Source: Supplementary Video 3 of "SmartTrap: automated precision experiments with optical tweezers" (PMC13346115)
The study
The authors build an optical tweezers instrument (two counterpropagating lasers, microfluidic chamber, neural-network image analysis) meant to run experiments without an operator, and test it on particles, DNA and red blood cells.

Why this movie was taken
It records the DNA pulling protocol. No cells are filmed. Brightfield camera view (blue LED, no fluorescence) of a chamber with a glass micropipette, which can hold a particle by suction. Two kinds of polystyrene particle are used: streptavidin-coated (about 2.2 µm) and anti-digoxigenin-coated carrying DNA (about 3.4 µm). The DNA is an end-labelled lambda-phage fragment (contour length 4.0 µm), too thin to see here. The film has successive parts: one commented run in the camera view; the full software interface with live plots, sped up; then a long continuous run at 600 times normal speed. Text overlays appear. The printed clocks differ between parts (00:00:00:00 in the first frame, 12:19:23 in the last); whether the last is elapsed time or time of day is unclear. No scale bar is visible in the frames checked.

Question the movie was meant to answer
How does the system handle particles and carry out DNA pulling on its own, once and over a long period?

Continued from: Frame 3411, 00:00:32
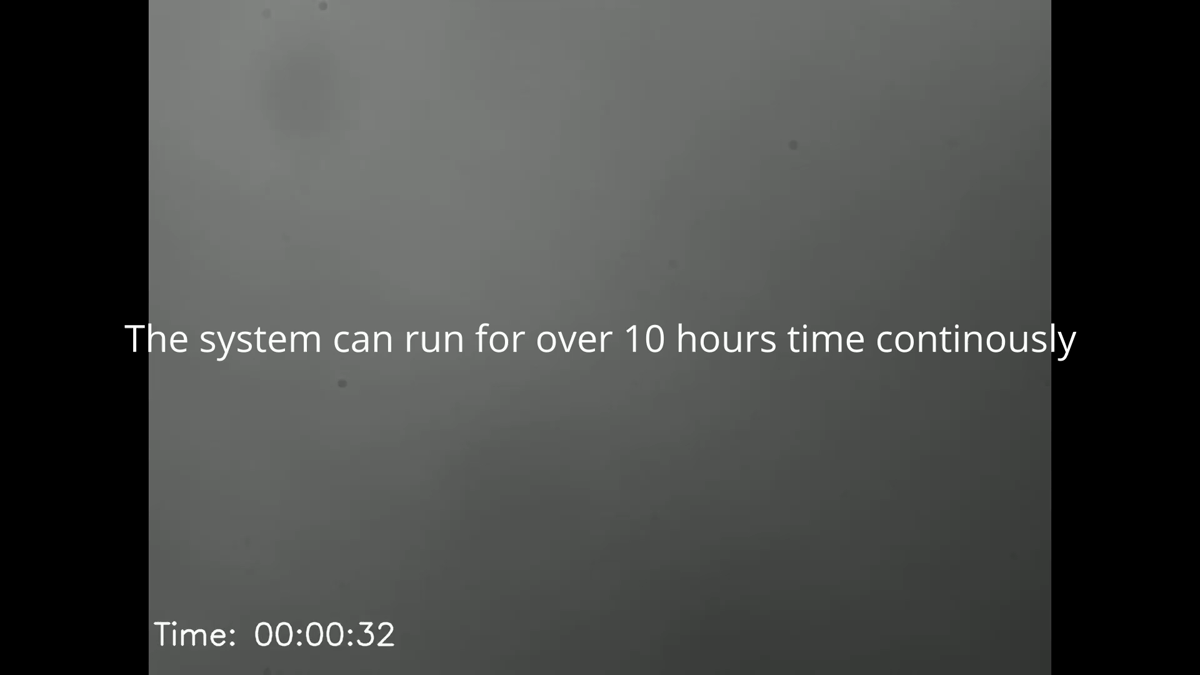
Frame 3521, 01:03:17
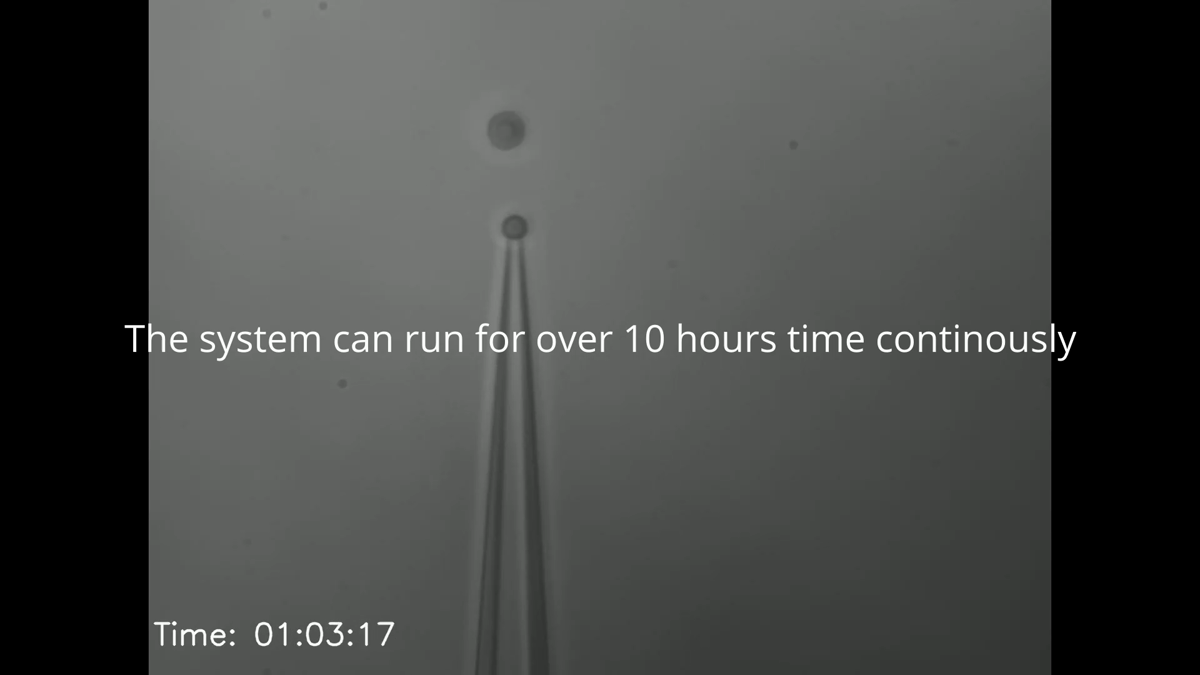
The system has probably stretched DNA at least once, twice cleared its trapped bead, and begun again on another pair within about an hour. By 5 min a large bead is trapped while a pipette already carrying a bead approaches out of focus. By 9 min the beads face each other with about 0.3 µm between surfaces, using bead sizes as a ruler. Relaxed DNA can bridge that distance, so a free end could find streptavidin there. The field is empty at 18 min, and another pair is in place at 23 min. Its gap goes from about 3 µm to 0.6 µm at 28 min, 5.2 µm at 32 min, and back to between 1.5 and 3 µm from 36 to 50 min, so an intact molecule would pass between slack coil and partial overstretching.

Everything is gone again by 55 min. A pair is back at 59 min and is now about 5.5 µm apart. That is 1.4 times the contour length, still short of the roughly 1.7 typical of full overstretching. Views some five minutes apart would miss cycles as short as those in the commented run, and without force data unlinked beads would look the same.

The broad smudge has gone while the small spots remain fixed: it was probably a passing out-of-focus bead, and they are dirt.

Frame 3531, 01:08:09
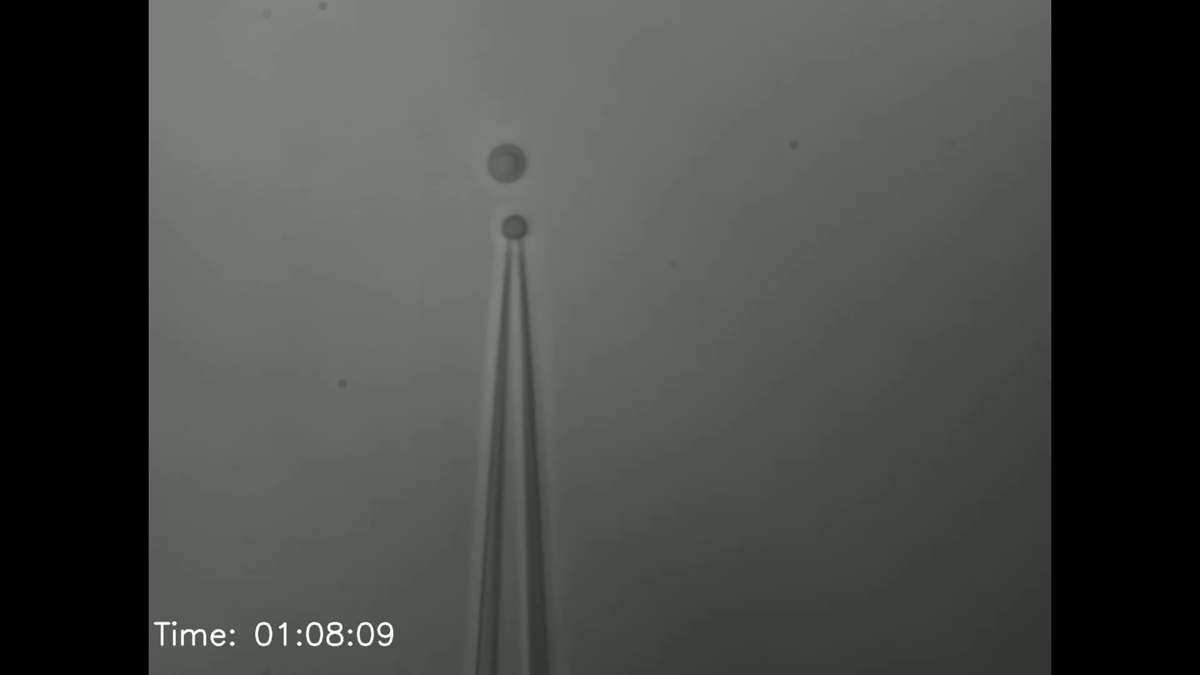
The DNA, if this pair is tethered, has gone from partial overstretching back to a slack coil. The pipette bead has not moved, while the trapped bead has come about 2.8 µm closer along the pulling line, halving the surface gap from about 5.6 to 2.8 µm. For an intact molecule at 70% of its contour length, the worm-like chain model predicts only about 0.3 pN, over a hundredfold below the overstretching plateau. Any base pairs opened by the pull could re-form here, though in other work strands that peel back from ends or nicks re-anneal more slowly, so the force can lag on release.

The pair is probably the same one, since both beads keep their size and alignment. Nearly five minutes could hide whole pulling cycles, and untethered beads could follow the same path. The gap is also a minimum extension: DNA anchored away from the facing point on the pipette bead, which suction keeps from turning, would span more.

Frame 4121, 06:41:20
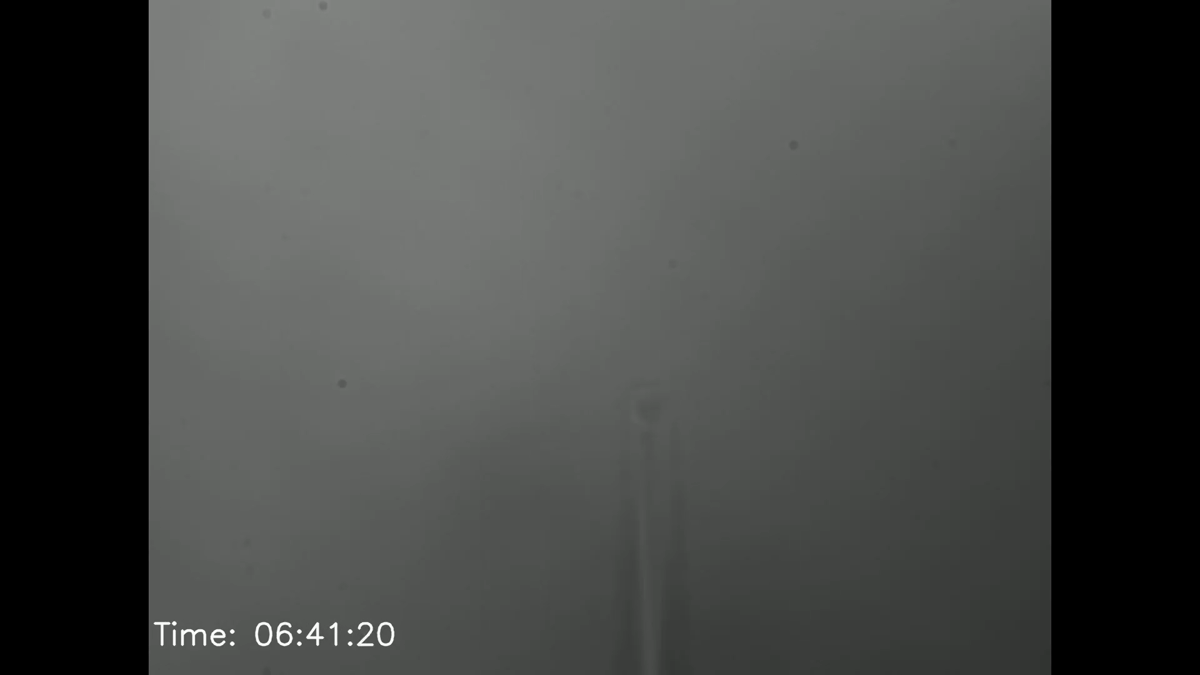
The system keeps supplying and testing bead pairs for more than six hours, but it now holds no DNA tether. Of 74 views about four and a half minutes apart, roughly 52 show a large trapped bead facing the bead on the pipette. Another 11 show a bead in the trap with the pipette distant or out of view, as when a new partner is brought back; the first comes at 1 h 12 min. Only 11 show an empty trap. Large beads therefore kept reaching the trap throughout, which weakens my worry that settling would soon exhaust the supply.

The gap varies from contact, as at about 2 h 2 min, to a little over 5 µm. Contact would let a DNA end bind streptavidin, slack DNA would span gaps below 4.0 µm, and an intact tether at the widest gaps would be partly overstretched. Which pairs were actually linked cannot be told without force.

At 5 h 47 min the trapped bead is about 23 µm from the pipette bead, several times what one overstretched fragment could bridge. This looks like a new partner arriving, because a close pair follows at 5 h 52 min. Now the trap is empty and the pipette is badly out of focus, as it often is during a focus search; a dark blur on its tip is probably a bead.

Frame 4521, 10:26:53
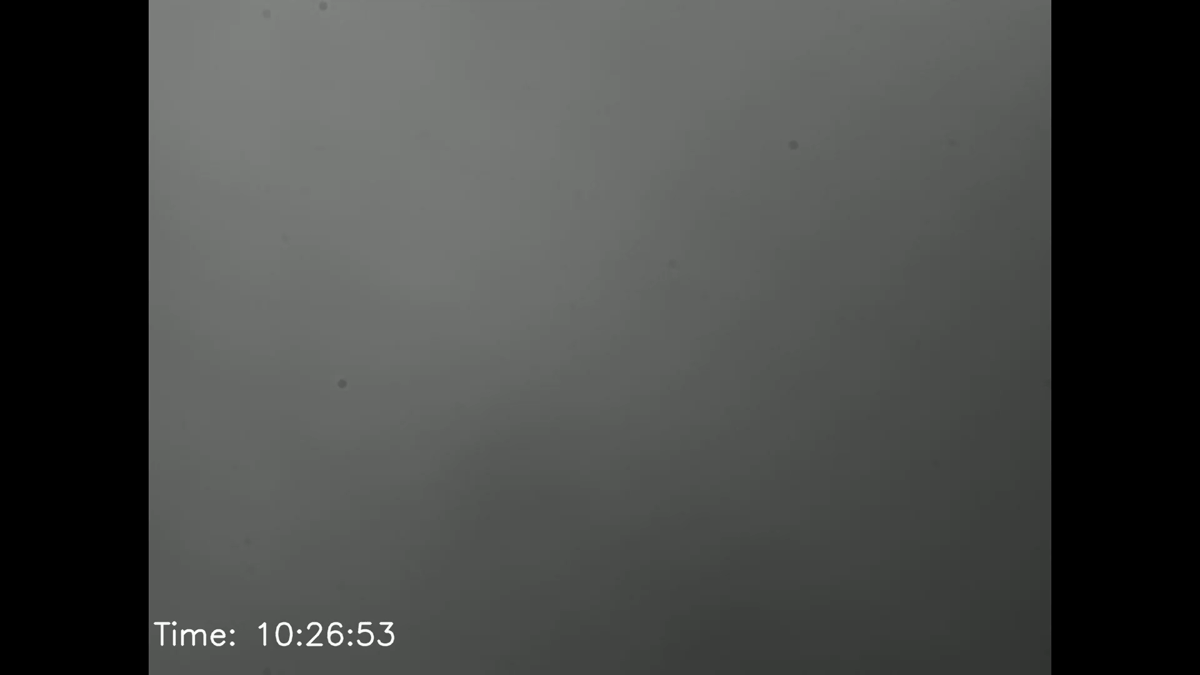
The system holds no DNA now, but it kept assembling bead pairs until about 10 h 9 min. Pairs are present at 6 h 51 min to 7 h, 7 h 8 to 7 h 13 min, 7 h 35 to 7 h 40 min, 8 h 12 min, 9 h 1 to 9 h 6 min, 9 h 24 to 9 h 33 min, and 9 h 56 to 10 h 9 min. The beads overlap or touch at 6 h 51 min, 9 h 56 min and 10 h 4 min, close enough for a DNA end to bind. The gap is about 5 µm at 8 h 12 min and 10 h 9 min, which would partly overstretch an intact tether. The trapped bead at 7 h 8 to 7 h 13 min is smaller than the usual large one, so its type is uncertain.

The waits are lengthening. The trap is empty in about 31 of 50 views here, against 11 of 74 in the preceding five and a half hours, and no bead appears in the four views from 10 h 13 min. Bead capture has therefore become the slow step. A thinner supply from settling, sticking or a partial clog could do this, and so could a weaker trap; the views cannot tell them apart. DNA slowly released from antibody would leave beads available but untetherable, so it cannot explain an empty trap.

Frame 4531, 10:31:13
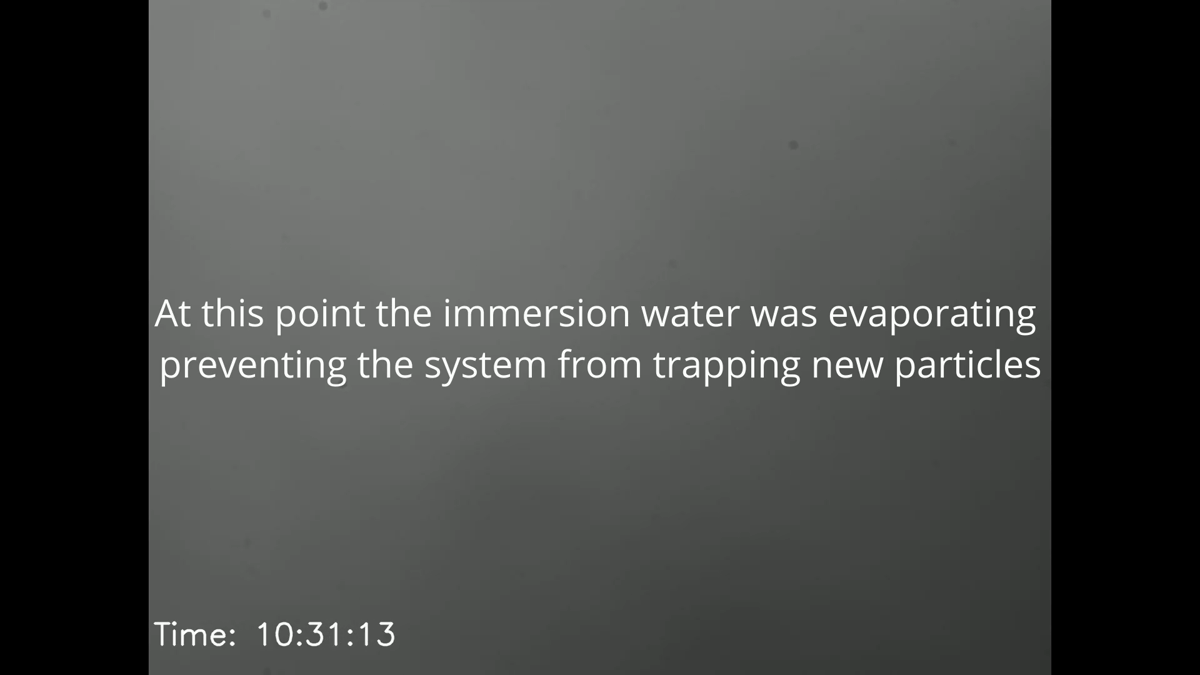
The system still holds no DNA, and its experiment has stalled at the first step: without a trapped bead, no molecule can be offered a partner. Neither bead nor pipette appears, and the scene has not visibly changed in just over four minutes; the last pair was in place about 22 minutes ago. The caption gives the authors' cause, evaporating immersion water, so a weakening trap is now the better reading of the lengthening waits, though a thinning bead supply could still contribute.

That water lies between objective and chamber, outside the fluid bathing the DNA, so its loss should leave the DNA and its end linkages intact. As air replaces it, the steepest laser rays are reflected or badly focused, weakening the pull on polystyrene. Uneven loss between the two objectives could also unbalance the opposing beams and push beads out. Background brightness matches that of the hours when beads were still being caught, so the camera view itself does not report the evaporation.

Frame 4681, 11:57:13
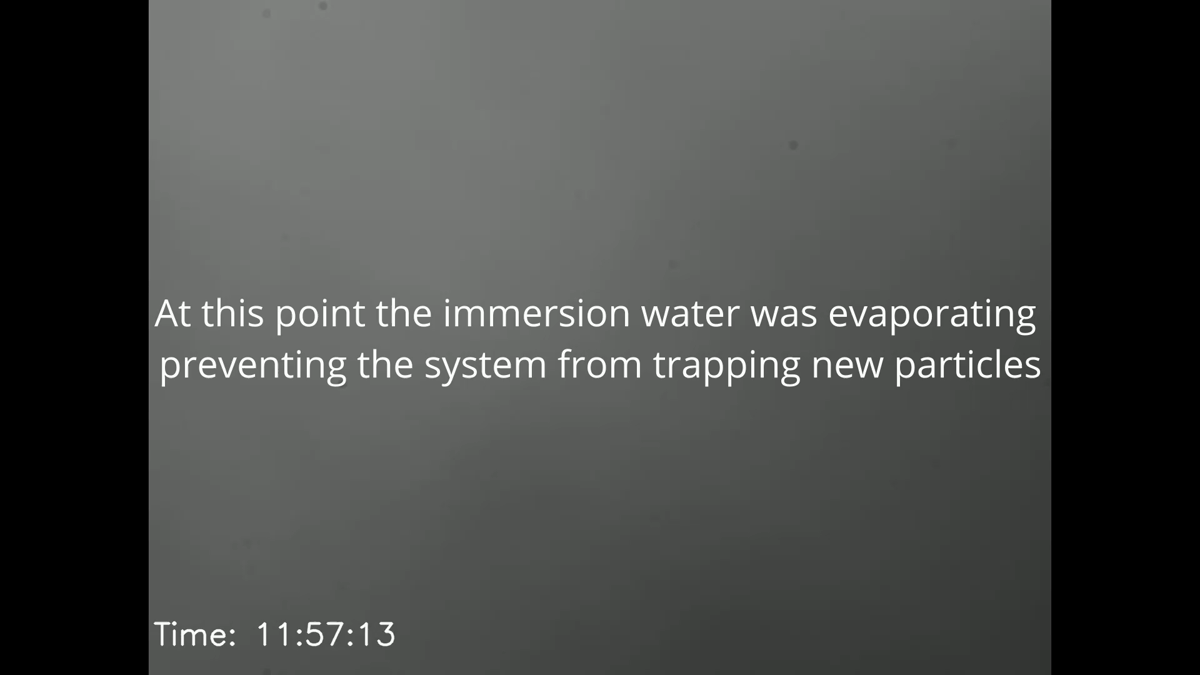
The system did not visibly recover: over another 86 minutes no bead or pipette appears in any view, so no DNA tether can have been present at those moments. Even in the slow hours before, a pair appeared at least about every 50 minutes, so emptiness this long points to a lasting failure rather than an unlucky wait. It fits the authors' explanation, because lost immersion water would not return without refilling.

The empty field does not show that beads have run out. An objective without its water would also image the chamber poorly, so beads could drift past too blurred to recognise. The dirt spots stay equally distinct, but they lie in the optics and cannot report focus inside the chamber. Background brightness stays constant and close to its level when beads were still being trapped, so the light path gives no independent sign of water loss; the cause rests on the caption. DNA on unused beads is probably still intact, but nothing here tests it.

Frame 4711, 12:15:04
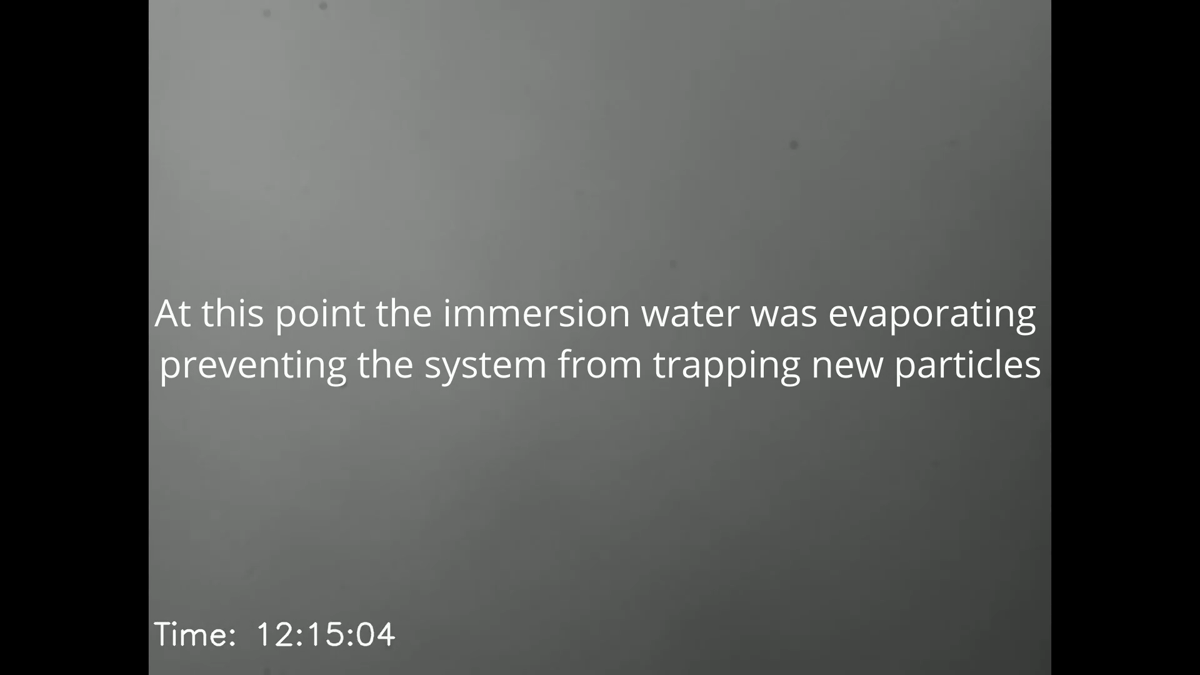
The system remains stalled without a DNA tether, and the light reaching the chamber now changes abruptly for the first time in the long run. No bead or pipette appears in any view over nearly 18 minutes, with views less than five minutes apart. In the interface session pairs stayed in view for several minutes from capture through stretching, so a full attempt here should probably have been caught at least once. The last pair was at 10 h 9 min, about two hours ago.

Background light had been almost constant for twelve hours. It brightens by roughly a seventh at 12 h 1 min, dips slightly below its old level at 12 h 6 min, then climbs again to about a tenth above it, most strongly on one side of the field. An uneven, sudden change like this could come from the immersion layer finally breaking up or pulling away, but lamp drift or someone touching the instrument could also cause it. Since trapping stopped well before, the shift would mark a late stage of the problem rather than its start. Unused DNA is probably unharmed: the fault lies in delivering light to the beads, and molecules on untrapped beads simply stay coiled and untested.

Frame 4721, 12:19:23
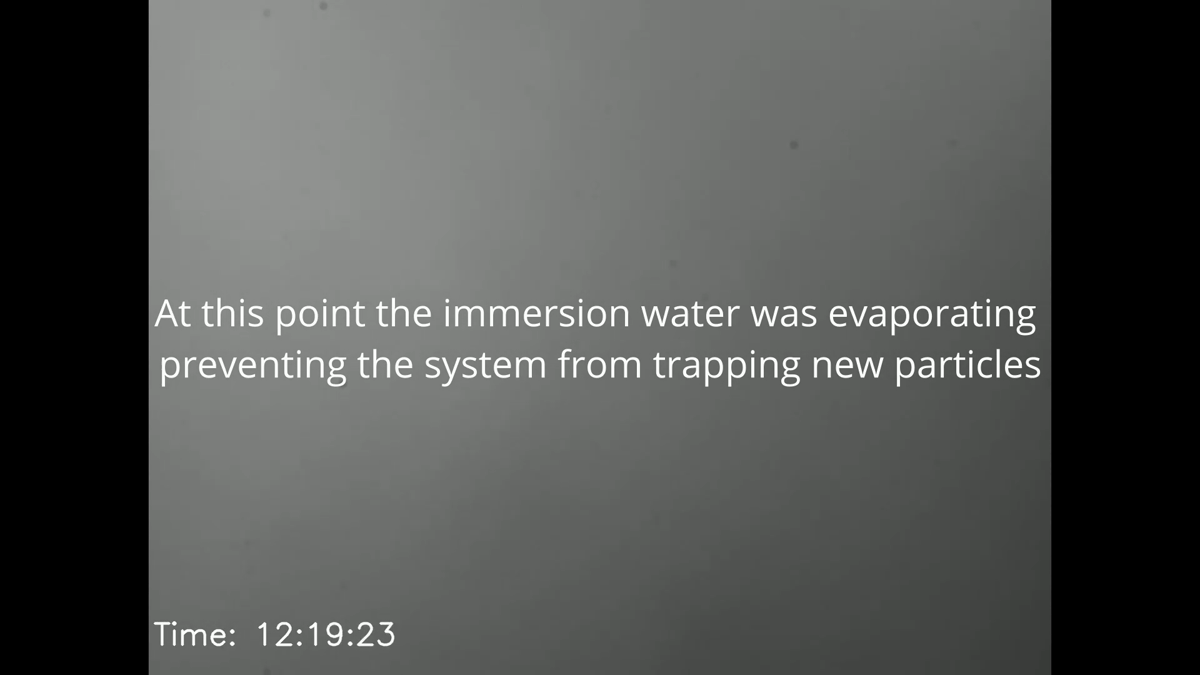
The system did not visibly recover over these last four minutes: no bead or pipette appears, so the run ends with no DNA tether in view. The background light rises by only a further 2% and the fixed dirt spots stay put, so nothing suggests that trapping is returning.

Across the long run, the last bead pair was in place from 9 h 56 min to 10 h 9 min, first touching and finally about 5 µm apart, so successful assembly lasted just over ten hours. A brief capture between later views cannot be excluded. The interface session remains the best evidence that DNA was actually pulled, because its force rose steeply, ran along plateaus near 65 pN and then fell back, sometimes abruptly. Here, bead positions alone cannot show how many molecules were tethered. The authors' explanation places the limit in the optics rather than in the DNA, whose condition at the end is untested.

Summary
The system holds one DNA molecule between two beads: antibody grips one end on the larger bead, and streptavidin on the smaller probably binds the other. In the commented run, the trap caught a small bead by 26 s and suction took it onto the pipette at 49 s. A larger bead was trapped by 1 min 32 s, the beads touched at 2 min 22 s, and "Molecule detected" followed. From 3 min 18 s to 6 min 23 s the gap cycled six times between about 1.2 and 5.6 µm, so intact DNA would have gone repeatedly from slack coil to partial overstretching.

In the interface session, one molecule was overstretched near 60–69 pN and released twice between about 6 min 50 s and 10 min, its force lagging on release. A later pair gave several tethers, two reaching 62–66 pN before snapping at about 14 min 23 s and 15 min 33 s. Force then stayed flat.

In the long run, bead pairs kept appearing until 10 h 9 min, with longer empty spells after about 7 h. Views from 10 h 13 min to 12 h 19 min showed none; the authors blame evaporating immersion water.

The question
Largely. The commented run shows the whole order: catch a bead, hand it to the pipette, catch its partner, align, touch, separate and pull in cycles. The interface session adds force, showing that DNA was really pulled and that large beads were replaced while the pipette kept a bead. The long run shows bead pairs assembled and moved for just over ten hours, then a stall. Without force there, the movie cannot establish how many molecules were tethered, whether each was single, or whether nobody intervened.

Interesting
First, force stayed nearly constant around 60–69 pN over about 3 µm, and on release it fell below the pulling curve, with jagged steps at first. I am fairly confident of overstretching, and strand separation with slow re-annealing probably explains the lag (PMC11724298). Pulling at several salt concentrations, with fluorescent protein marking single strands, could test it.

Second, force fell abruptly to zero more than once while the gap was still widening, and the same beads then formed new tethers. I am fairly sure tethers failed; that the antibody–digoxigenin bond gave way is likely from its known weakness (PMC4191378) but not shown. Replacing that bond with a covalent link would test it.

Third, after about 15 min 40 s the same pair gave only flat force despite repeated contact. It had carried DNA, so its usable molecules or binding sites may have been spent; in the later attempts the beads may simply lack DNA, as the captions say. Staining DNA on the beads, and retrying each large bead against a fresh streptavidin bead, would help distinguish these.

